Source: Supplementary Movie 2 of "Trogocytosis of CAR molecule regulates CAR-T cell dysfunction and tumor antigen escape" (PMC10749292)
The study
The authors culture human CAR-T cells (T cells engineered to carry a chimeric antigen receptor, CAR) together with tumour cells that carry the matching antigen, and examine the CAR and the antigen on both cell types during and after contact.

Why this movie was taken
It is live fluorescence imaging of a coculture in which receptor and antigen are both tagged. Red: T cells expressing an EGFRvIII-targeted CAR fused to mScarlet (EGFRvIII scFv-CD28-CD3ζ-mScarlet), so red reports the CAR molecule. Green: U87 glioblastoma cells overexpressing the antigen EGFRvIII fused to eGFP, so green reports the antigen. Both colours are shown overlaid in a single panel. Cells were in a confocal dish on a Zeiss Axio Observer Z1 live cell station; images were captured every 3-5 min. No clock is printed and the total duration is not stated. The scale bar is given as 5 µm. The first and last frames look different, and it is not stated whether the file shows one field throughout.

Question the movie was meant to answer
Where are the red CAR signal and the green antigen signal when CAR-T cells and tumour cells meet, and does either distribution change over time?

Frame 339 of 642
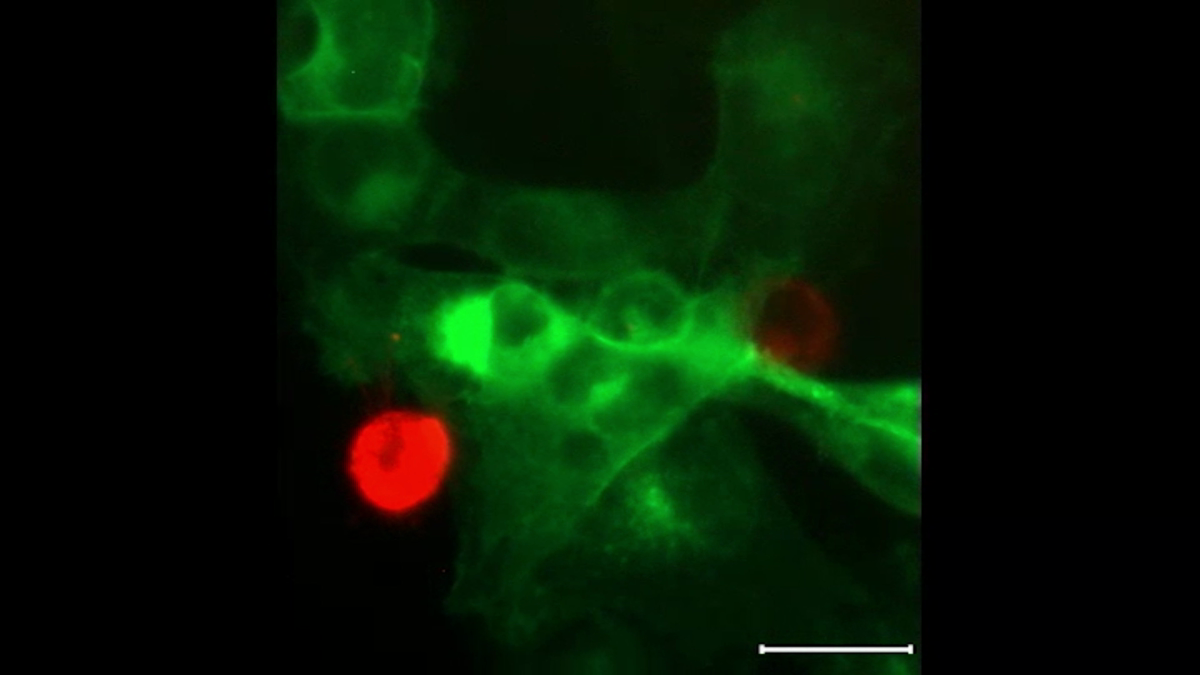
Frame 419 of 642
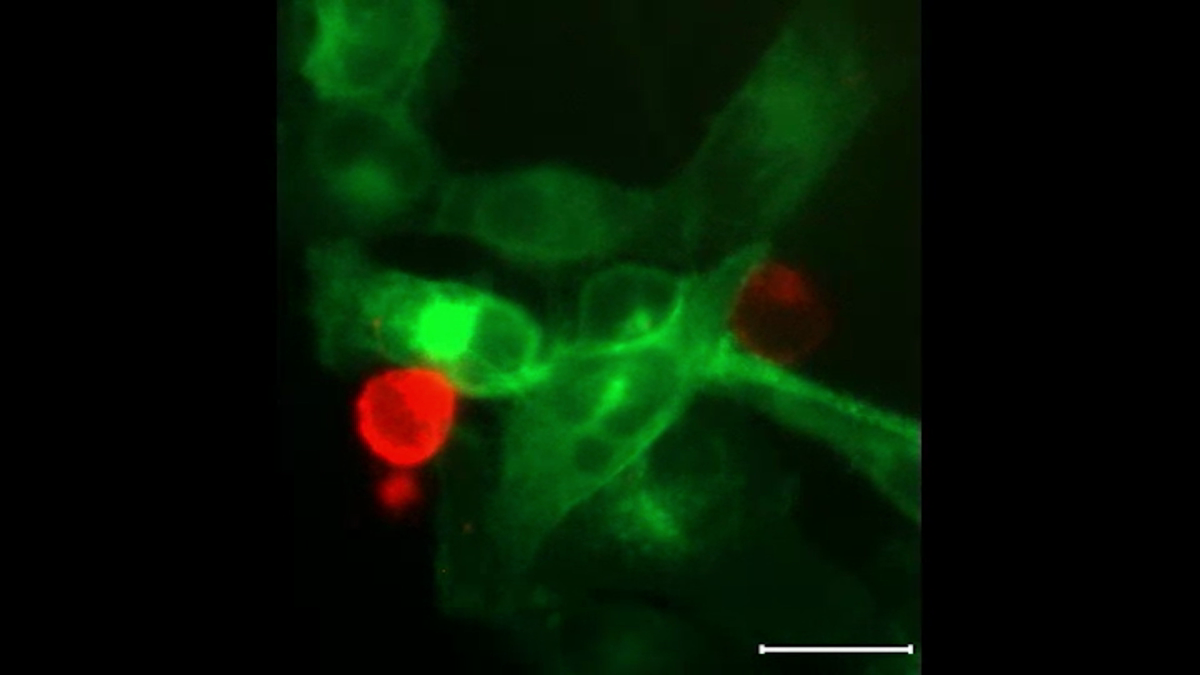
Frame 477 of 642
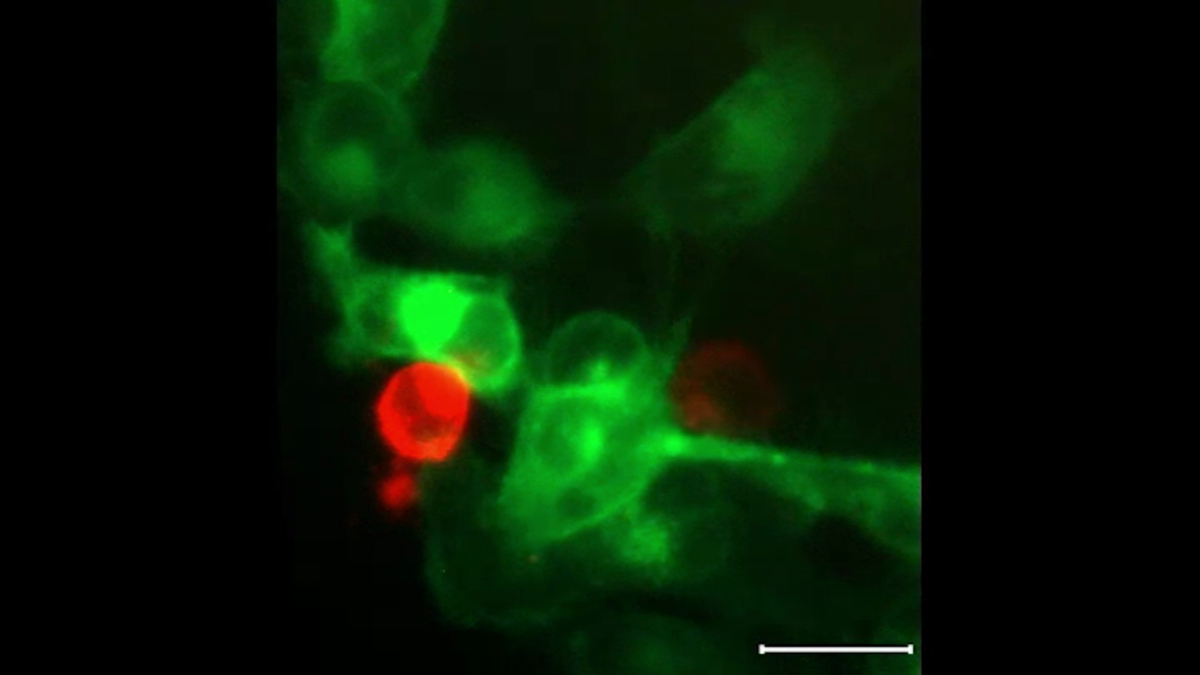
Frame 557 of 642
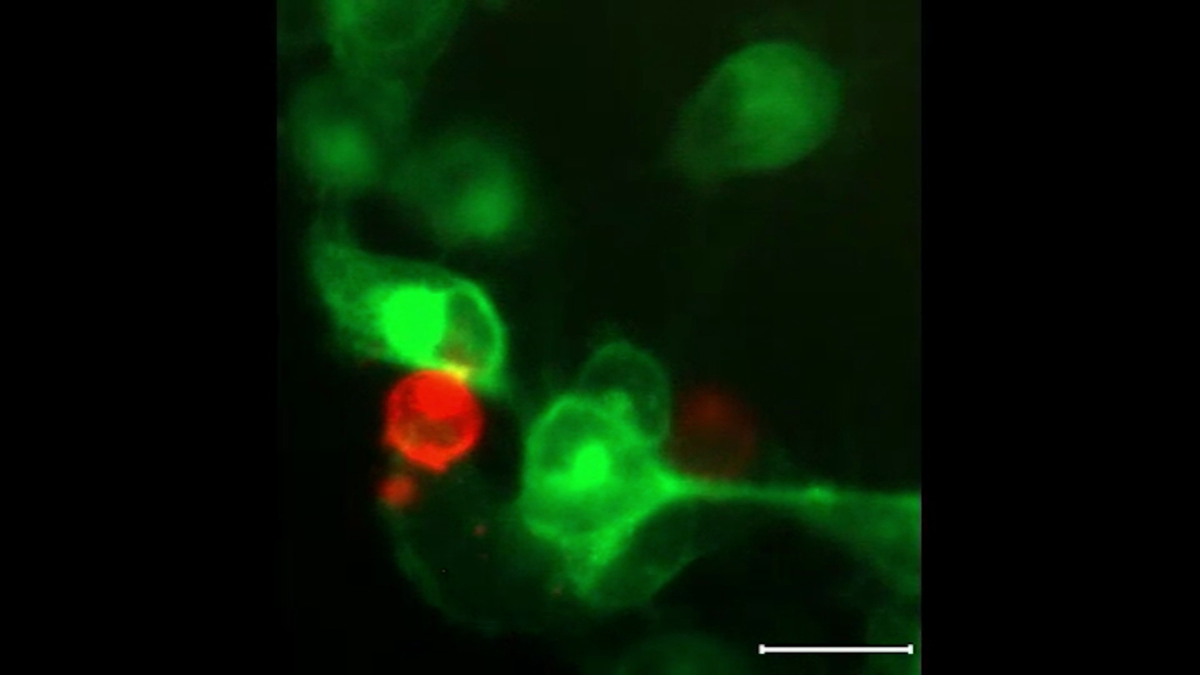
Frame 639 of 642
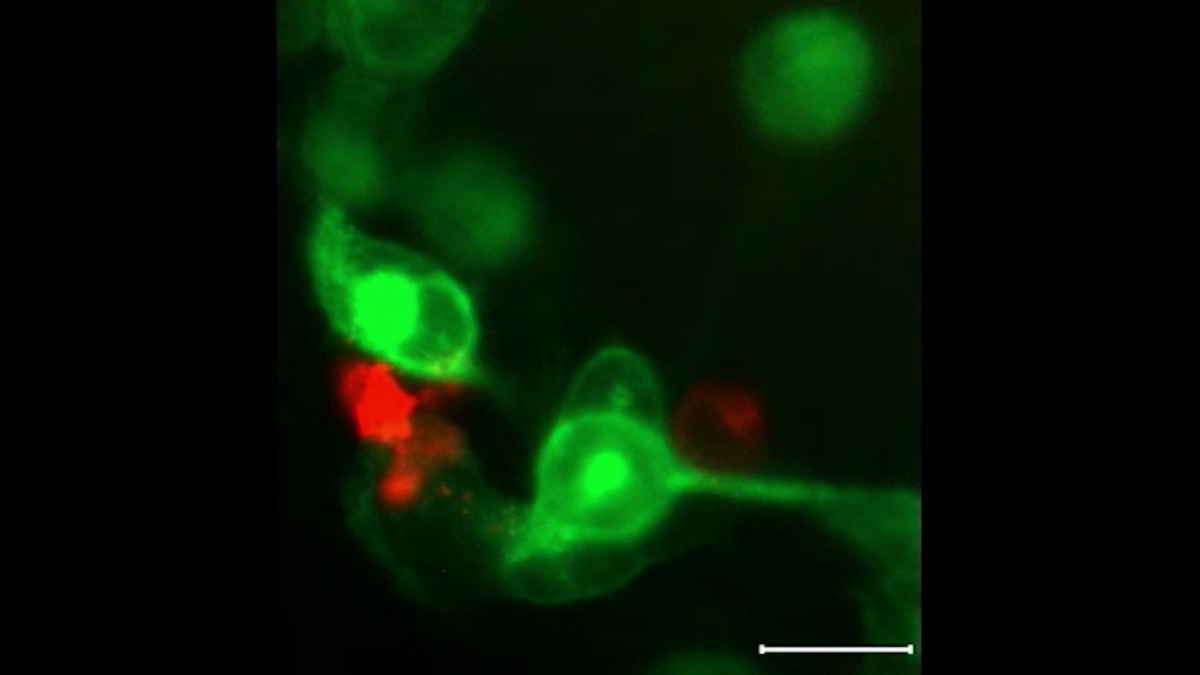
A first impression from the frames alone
The T-cell rear, not the synapse, may be the release site for CAR membrane. As the T cell docks, its tail narrows into a CAR-rich knob that stays almost detached for the rest of the movie, even when the body collapses. Several specks on the dim tumour cell first appear next to this knob or the adjacent flank, whereas the main contact faces a different cell. Uropods are known to leave membrane behind in migrating leukocytes. I infer that a uropod or retraction-fibre route might deliver CAR to bystander tumour cells, unlike classical synaptic trogocytosis.

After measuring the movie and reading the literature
CAR specks not preferentially from the T-cell tail
One engineered T cell leaves a stuck, stalked tail knob behind as it attaches to a tumour cell, but the six CAR specks followed on a neighbouring tumour cell did not first appear closer to that knob than chance would place them, and an earlier one came from the cell's front filaments.

What would settle the cause is missing: no tail marker, no myosin or ROCK block, no z-stack. Everything below comes from one T cell.

As this bright CAR-T cell pulls up against a green tumour cell, its lower edge stays fixed and is drawn into a stalked knob. That part of the finding is right. The body centre climbs about 45 px while the knob moves about 2 px or less, and the connection narrows from about 80 px to under 20 px, with openings around frames 541-557. It resembles a tail still stuck behind a cell moving forward. It is dimmer than the body, not CAR-rich, and the collapsing body runs back over it near the end, so 'almost detached for the rest of the movie' is too strong.

The conclusion drawn from it is not supported. Seven speck births could be followed. One, the earliest, sits at the tip of front filopodia on the main-contact cell, before any knob exists. Six are on the dim cell. At the standard threshold all six are nearer the body edge than the knob edge. Compared with all margin the dim cell could touch at that distance, they lie at the 0.52 point on average, where 0.5 is chance. Simulated release from the knob gives 0.07-0.20, so the test could have seen it. A mixture is not excluded.

The argument that the main contact 'faces a different cell' is a selection effect: the dim cell touches only flank and rear, and overlaps them increasingly (rear green 15 to 53).

Some measurements go the other way. The knob loses 23% of its red in the very interval when the first of these specks appears, although narrowing of the neck could also do this. The antigen brightening on the flank just before that speck recurs later without a counted speck. The last three followed after neck thinning, as the cell collapsed, and could be fragments of either.

The best reading is release at more than one antigen contact, with a possible minor tail or debris share. In movie S1, specks remain where contact-side filopodia had been, with no knob seen.

The paper says CAR granules transfer 'via immune synapse' and maps no release site in text or Figs 1-5; supplement images could not be opened. Rear release of receptor-bearing particles is already published for the TCR. What is left as new is a single-cell description of CAR specks on a second tumour cell.

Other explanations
1) Uropod/retraction-fibre release (the reader's). For: S5 is 17 px from the knob edge; S3-S5 form a short row just after the f541-557 gap; knob red falls 23% when S1 appears. Against: births as a group are not near the knob (mean 0.52 against 0.07-0.20 simulated); the row hangs under the body's lower face where a nub stood at f553; S2 appears 6-13 px from the body with no knob loss (141k to 139k). About 10% as main source; about 25% that it gave at least one speck. 2) Debris from the collapsing T cell: body mask 8062 -> 5398 px at f565-577 as S4-S5 appear; about 35% for S3-S5; cannot explain S0-S2, which precede it. 3) Floating debris or another T cell: probable for the speck first seen at (803,193) f217, far from any T cell; unlikely for S1-S5, which start at the cell margin. 4) Artefact: the fixed dot at (445,571) is a hot pixel, excluded; S1 and S2 tracks last 35 and 27 detections, so are not noise. 5) Selection: the main contact is with another cell, so specks counted on the dim cell must begin at the flank or rear whatever the mechanism.

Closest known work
Nearest: PMC6128830 (passages opened): T cells leave TCR-rich microvilli particles on antigen-presenting cells, more of them BEHIND the cell in motile mode. PMC10205730 (passages opened): long protrusions fragment at the rear edge of migrating T cells. Same: receptor-bearing particles, rear release. Differs: TCR, and for the rear-release data CD4 cells on lipid bilayers; no CAR, no second tumour cell. PMC7614748 (passages opened): TCR ectosomes at the CTL synapse, endocytosed by targets. PMC2965768 (passages opened): uropods form transfer contacts, but for HIV Gag. Abstract only: PMC6748831 synaptic ectosomes, PMC11473597 migrasomes. Source: PMC10749292. Left as new: only a single-cell description of CAR specks appearing on a second tumour cell at a side or underside contact.

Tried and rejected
Automatic puncta tracking gave 56 tracks of >=4 detections, many of them texture in green structures; the relevant births were checked by eye. Rejected: knob as CAR-enriched; bleed-through as the source of rear green; the dim T cell as a replicate, since its early speck appears away from it. Withdrawn from my first draft: that knob red falls without steps (there is a 23% step at f379-385) and that the green rise at f379 singles out a release site (it recurs). Bleaching and focus cannot be separated from slow knob loss.

